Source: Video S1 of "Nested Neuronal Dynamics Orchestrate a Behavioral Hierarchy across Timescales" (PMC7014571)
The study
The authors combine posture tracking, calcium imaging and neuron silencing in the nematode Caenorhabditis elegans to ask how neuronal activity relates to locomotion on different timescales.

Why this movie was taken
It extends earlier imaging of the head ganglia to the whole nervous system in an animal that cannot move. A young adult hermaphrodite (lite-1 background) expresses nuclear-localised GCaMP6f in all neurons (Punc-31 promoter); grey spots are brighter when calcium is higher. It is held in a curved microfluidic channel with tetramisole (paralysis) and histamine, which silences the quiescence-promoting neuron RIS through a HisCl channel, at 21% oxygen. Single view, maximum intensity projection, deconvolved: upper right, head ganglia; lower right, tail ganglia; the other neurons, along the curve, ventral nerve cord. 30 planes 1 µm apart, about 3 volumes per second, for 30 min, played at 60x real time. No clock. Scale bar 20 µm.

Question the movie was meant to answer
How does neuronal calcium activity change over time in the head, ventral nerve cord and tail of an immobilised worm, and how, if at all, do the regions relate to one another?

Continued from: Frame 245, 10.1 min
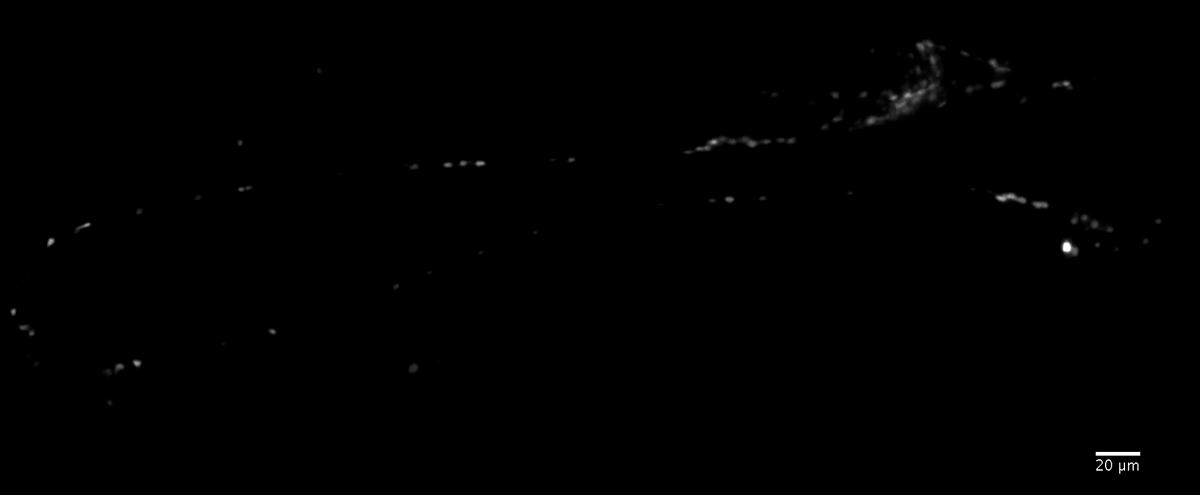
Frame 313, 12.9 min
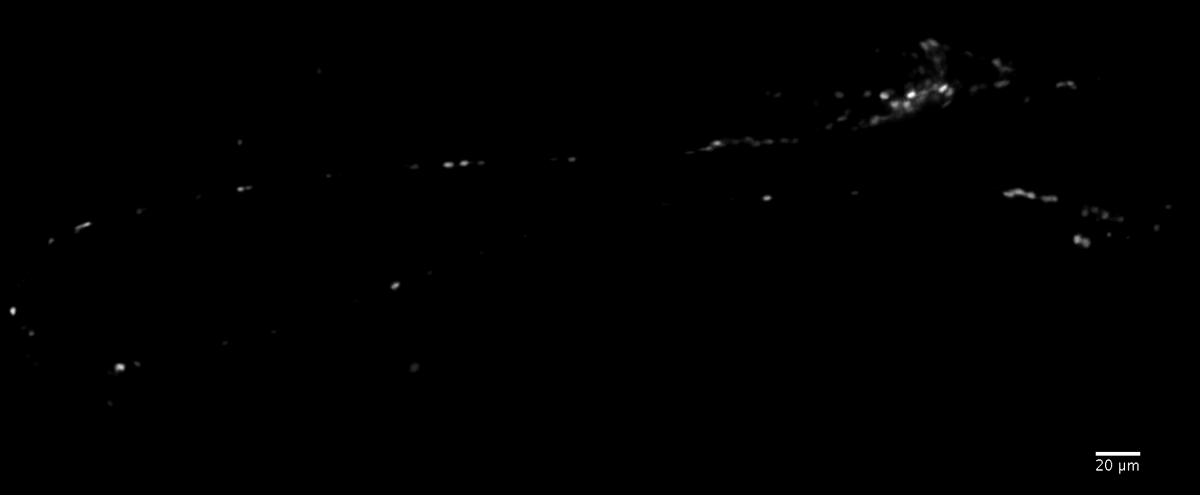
The nervous system settles into the opposing command state for about 2.7 min without a break, from 10.0 to 12.7 min, far longer than its earlier 10-20 s stays. Head-row cord partners still bright at 10.1 min are dim by 10.5 min, so the cord was again finishing its switch late.

The opposing cord neurons, from mid-body to tail, peak around 10.5-11.0 min, then weaken by roughly a quarter to a half at different rates as the head row stays quiet. Motor neurons may be adapting while the command persists, or the command itself may be weakening; their continued activity makes global quiescence unlikely. The dominant tail-pair cell stays very bright, but its signal is clipped and its overall light shrinks too, so it need not be steadier than they are.

At 12.7 min the anterior head row returns abruptly, the posterior head neuron and cord partners follow within about 10 s, the opposing cord set fades and the tail cell falls to its partner's level.

The rear preanal signal brightens at 11.0 min, within the opposing state, so my assignment of it solely to the head-row state was too firm; neighbouring cells of both classes may overlap there.

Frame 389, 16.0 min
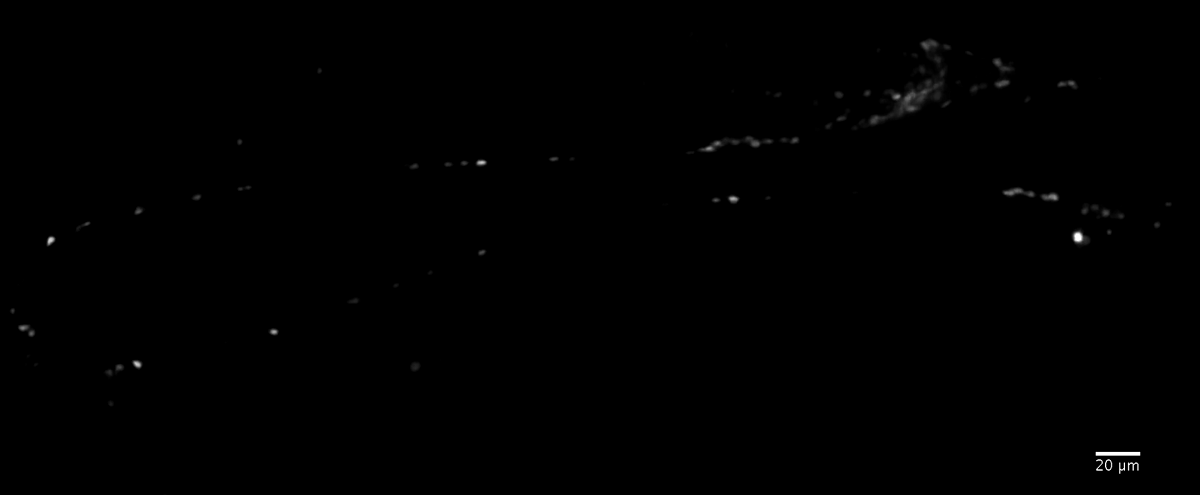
The nervous system returns to the head-row state until 15.7 min, but this state becomes unstable, and a full opposing state follows by 15.9 min. Head row and cord partners strengthen by 13.4 min and stay high at 13.9 min. From 14.1 min the head row drops out repeatedly for only 5-10 s, most clearly at about 14.45, 14.7 and 15.2 min. At each of these the dominant tail cell brightens, but the opposing cord neurons rise only weakly before the head row recovers. The command is probably starting to switch and failing; motor neurons that follow it over several seconds barely have time to exchange.

At 16.0 min the exchange is complete: head row and partners are quiet, interleaved cord neurons are active from just behind the head to near the tail, and the dominant tail cell is very bright. After 16 min of immobility the same sets still alternate, consistent with internally generated commands.

A lone neuron lying off the cord brightens as the dropouts begin and fades by about 15.3 min. The other member of the tail pair dims at 14.5 and 16.0 min, so my "little change in its partner" may have missed weak opposite modulation. The front preanal cells dim at 16.0 min while the rear signal persists, again suggesting mixed classes there.

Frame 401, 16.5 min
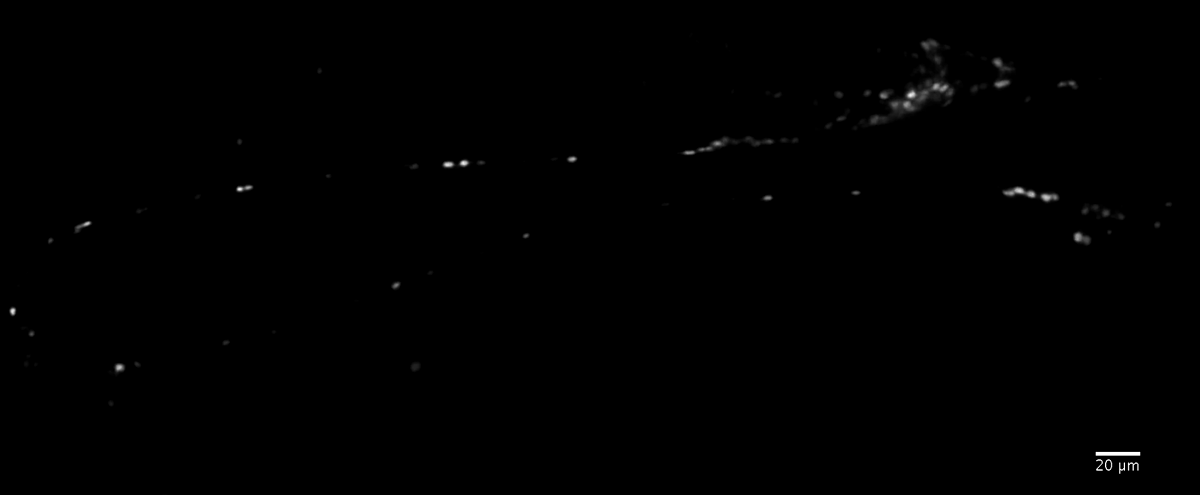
The nervous system switches back to the head-row state, and finer sampling catches the handover along the whole body. Through 16.1 min the head row is still quiet and the dominant tail cell very bright, though some opposing cord neurons, at mid-body for example, are already weakening. By 16.2 min anterior head-row cells have risen and the tail cell has dropped sharply, while both cord sets sit at intermediate levels. The posterior head neuron follows by 16.3 min, repeating the earlier recruitment order. The cord partners, from behind the head to near the tail, keep brightening until 16.5 min as their neighbours fade.

One command probably releases one motor neuron class while recruiting the other. Lingering calcium in the fading cells means the overlap need not reflect simultaneous firing.

The preanal cells, front and rear, gain signal together, so most of that group favours this state. The dominant tail cell's partner rises slightly as it falls, supporting weak opposite modulation within the pair.

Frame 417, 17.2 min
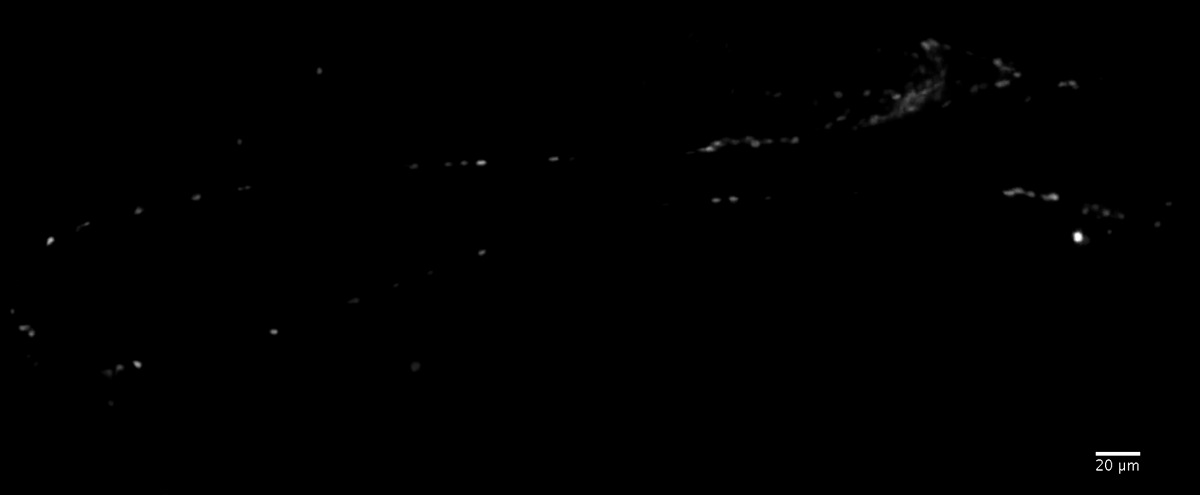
The nervous system leaves the head-row state after roughly 40 s and completes another body-wide switch. That state holds through 16.7 min. By 16.9 min several head-row neurons have dimmed, cord partners are weakening, and opposing cord cells at mid-body, around the bend and toward the tail are faintly appearing. The head row has largely collapsed by 17.0 min, with both cord sets at intermediate levels, and the opposing set dominates by 17.2 min.

The cord partner nearest the tail fades as early as the head row, so the cord's lag varies between cells and shows no simple head-to-tail wave. A shared command that reaches each motor neuron class along the whole cord would explain this.

The dominant tail cell rises steeply only from 17.0 min, as its partner dims. Most preanal cells lose signal, but the hindmost brightens as the one beside it dims, supporting mixed classes in that rear signal. The lone neuron off the cord brightens again as the head row falls, as it did during the dropouts near 14.5 min but not at 16.0 min. It may mark some exits from the head-row state rather than the opposing state itself.

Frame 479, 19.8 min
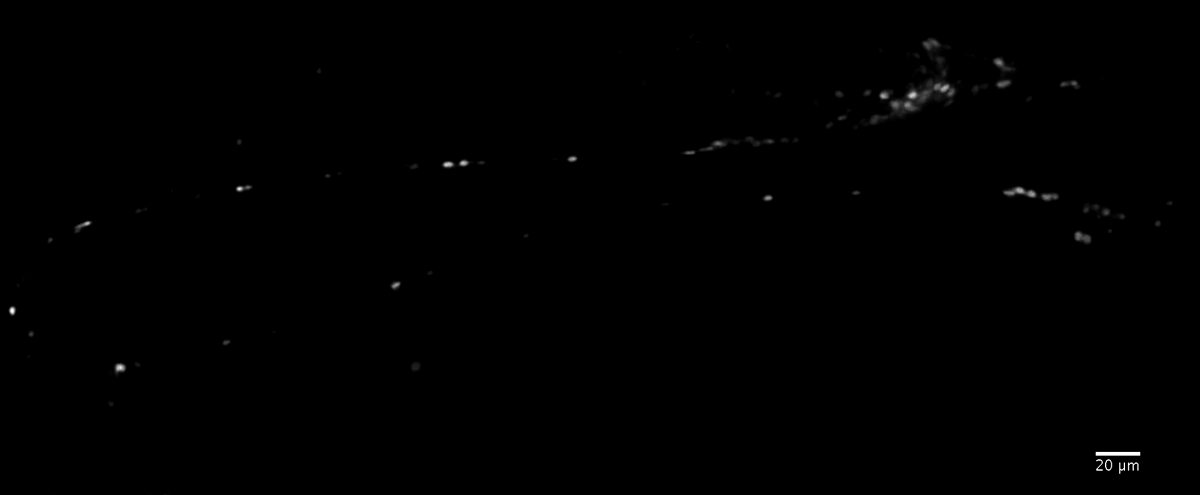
The nervous system again settles into the opposing command state, for about 2.6 min without a break, then switches to the head-row state at 19.5 min. The dwell almost matches the one that began at 10.0 min.

The head row stays quiet throughout, yet opposing cord neurons weaken from about 17.5-18 min at different rates. The one nearest the head is almost lost by 19.3 min and the pair toward the tail has dimmed, whereas the cell ahead of the bend persists better. The dominant tail cell stays bright but also sags towards 18.8 min, before a brief pulse near 19.3 min. Motor neurons may adapt under a maintained command, or the command may slowly weaken; that several cells keep firing argues against the whole animal drifting into quiescence.

At 19.8 min the head row and its interleaved cord partners are bright along the whole body. The dominant tail cell drops to its partner's level as that partner rises slightly. Front preanal cells strengthen while the hindmost dims, again indicating mixed classes. The lone neuron off the cord had already faded during the dwell, so it does not report the opposing state as such.

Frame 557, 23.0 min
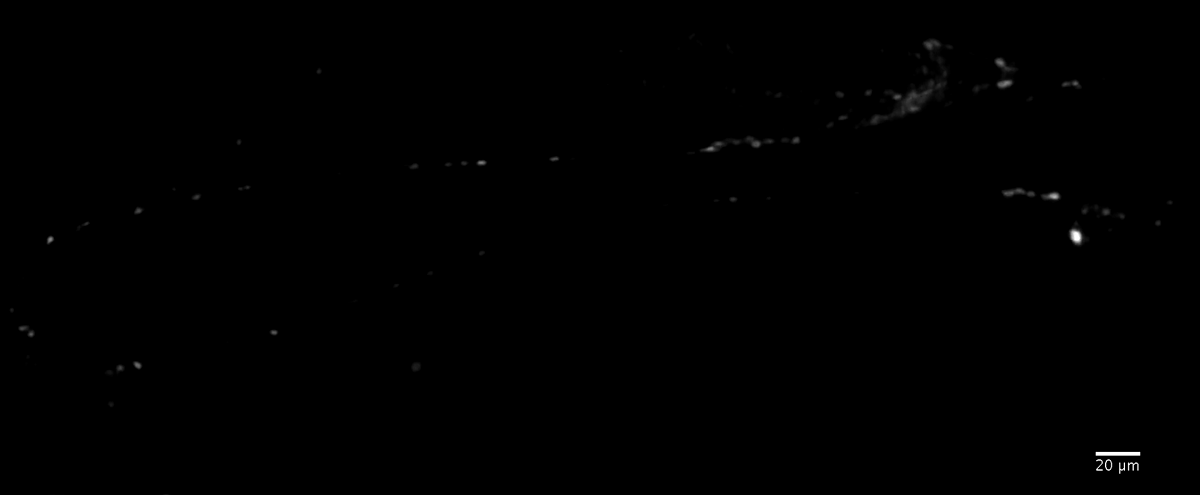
The nervous system favours the head-row state from 19.8 to 22.6 min, but repeatedly breaks it before a lasting opposing state begins near 22.7 min. The head row drops out at about 20.2, 20.9, 21.4 and 22.0 min. Most dropouts last only 5-15 s and recruit opposing cord cells weakly. The one at 21.4-21.7 min lasts about 20 s, long enough for partners to fall and opposing cord neurons to rise strongly. As near 14.5 min, a brief failure of the head command reaches the cord only in part, which again fits motor neurons that follow it over several seconds.

Two anterior head neurons stay bright through most of this period, so they outlast the brief dropouts. The lone neuron off the cord brightens with the first dropout but not with the next two.

By 23.0 min, interleaved cord neurons have exchanged activity along the whole body, and neurons just behind the head are stronger. The dominant tail cell has risen steadily as its partner dims, then gives a still brighter pulse at 23.0 min as the tail twitches slightly. That peak probably adds a local event to the shared command. Front preanal cells dim while the hindmost stays bright, again fitting mixed classes.

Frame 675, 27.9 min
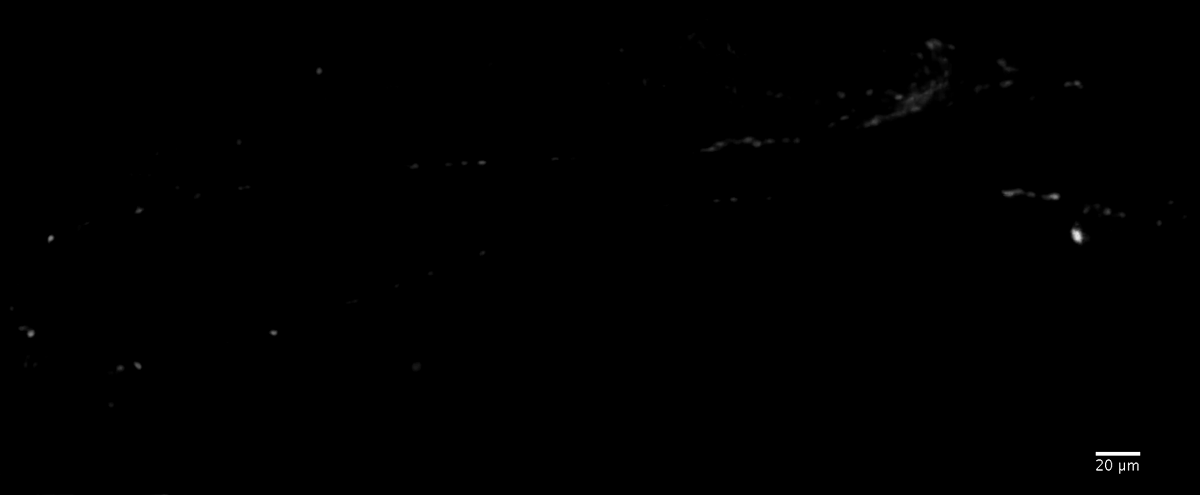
The nervous system keeps switching between the same two command states after almost 28 min. The opposing state entered near 22.7 min lasts unbroken until 25.2 min, a third dwell of about 2.6 min. The head row and its cord partners are then active for just over a minute, and the opposing state is back from about 26.4 min. The head row falls first and several cord partners fade over the next 10 s.

Two anterior head neurons build up over about 30 s once the head row is recruited, stay bright until it falls, and decay over the following 40 s or so. They did much the same from 19.8 to 23.0 min. They seem to accumulate activity slowly during the head-row state rather than mark the exit from it; their identity is unknown.

Opposing cord neurons weaken again within both opposing dwells, and the dominant tail cell declines with them, so weakening of the command is as likely as adaptation. The hindmost preanal cell varies more, brighter at 23.8 and 27.0 min and lower at 24.6 and 27.9 min. At 27.9 min the tail cell gives a sudden pulse with a slight tail twitch, as at 23.0 min. In other work, the tail neuron DVB fires brief calcium spikes that drive defecation [PMC9120479], so it or a neighbour may be responsible, but this is a guess.

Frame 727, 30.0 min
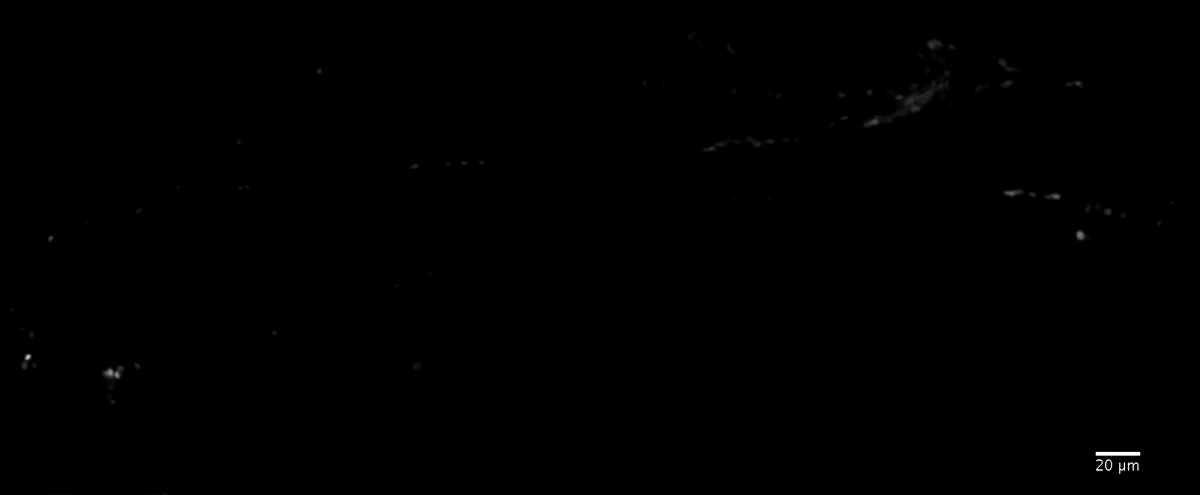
The nervous system stays in the opposing command state with the head row silent since about 26.4 min, now more than 3.5 min and its longest dwell. Opposing cord neurons along the body fall by about half or more between 27.9 and 29.8 min, and the faintest are lost. Baseline head signal hardly changes over this time, so bleaching does not explain it. The same weakening occurred in the three earlier long dwells, and here it simply runs further. The dominant tail cell falls back from its 27.9 min pulse within about 10 s, then declines slowly. Adaptation within the command, or a weakening command, could explain this. A low-activity period despite RIS silencing cannot be excluded.

At about 29.9 min two small groups of neurons around the mid-body bend brighten strongly within 5-10 s, although the head and most of the cord do not join. One group includes cells lying off the cord line. Weaker flickers had appeared in the same places earlier. This is a local event. In other work, HSN, the VC4/VC5 neurons flanking the vulva and the uv1 cells are active around egg laying [PMC5142809], so vulval circuit activity is a plausible guess. Early or isolated motor neuron recruitment is less likely, because the off-cord cells take part and the neighbouring cord neurons do not.

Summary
The paralysed worm's nervous system alternates between two persistent command states. In one, a head-ganglion row and a fixed set of ventral cord neurons are active (0.8, 1.7, 5.3, 16.5 min). In the other, these quiet while interleaved cord neurons and a dominant tail cell rise (0.3, 2.1, 16.0, 23.0 min). For the first 9 min the alternation is fairly rhythmic: the head row is recruited every 44-69 s, on average about 51 s, and the opposing state lasts only 10-20 s. Then the timing changes. Opposing dwells of about 2.6 min occur at 10.0-12.7, 16.9-19.5 and 22.7-25.2 min, and another runs from 26.4 min past 30 min. Between them the head-row state is often broken by 5-20 s dropouts (14-16 and 20-22.5 min). The pattern fits opposing head command neurons recruiting A- and B-type motor neurons. Head row as reverse is my guess. Paralysis is not perfect, as the tail slides about 20 µm over 11 min, but no rhythmic bending accompanies the switches. Baseline signal falls about threefold over the recording, probably partly by bleaching, yet the switches and the late local rise stand out from it.

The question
Calcium activity alternates between opposing sets of neurons, and head, cord and tail usually switch within the same few seconds to tens of seconds. The handovers at 0.3-0.8, 1.9-2.6 and 16.1-17.2 min show this best: interleaved cord neighbours exchange activity as the head row and dominant tail cell change oppositely. Cord signals follow the anterior head row by about 5 s, which may be slower calcium rather than later firing. Coupling is strong but incomplete: brief head-row dropouts barely recruit the opposing cord set, tail cells differ, and the tail pulses (23.0, 27.9 min) and 30.0 min mid-body activity look local. The movie answers clearly that the regions share slow dynamics, but only partly how they relate. Without cell identities or perturbation, it cannot establish forward or reverse meaning or causal direction.

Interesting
1. The early cycle of about 51 s is close to known body rhythms. A-type motor neurons freed from premotor neurons oscillate near 50 s [PMC5780044], and nicotine makes reversals follow the 45-50 s defecation cycle [PMC12507281]. Tetramisole is also a nicotinic agonist, so it might do likewise. Confidence is low, because the rhythm fails after 10 min. Test by imaging intestinal calcium alongside AVA, and by immobilising without the drug.

2. Opposing cord neurons weaken at different rates in every long dwell. Motor neurons may adapt under a sustained command, or the command may weaken, since the dominant tail cell also declines when its signal is not clipped. Confidence in the weakening is high, in the cause low. Test by holding AVB or AVA active optogenetically while imaging identified motor neurons.

3. Two mid-body groups brighten at 29.9 min without head-row recruitment. This may be vulval HSN/VC activity, independent of locomotor commands. Confidence is low to moderate: there was one large event, with weaker flickers in the same places before it. Label HSN, VC and uv1 cells, look for recurrence, and silence HSN.

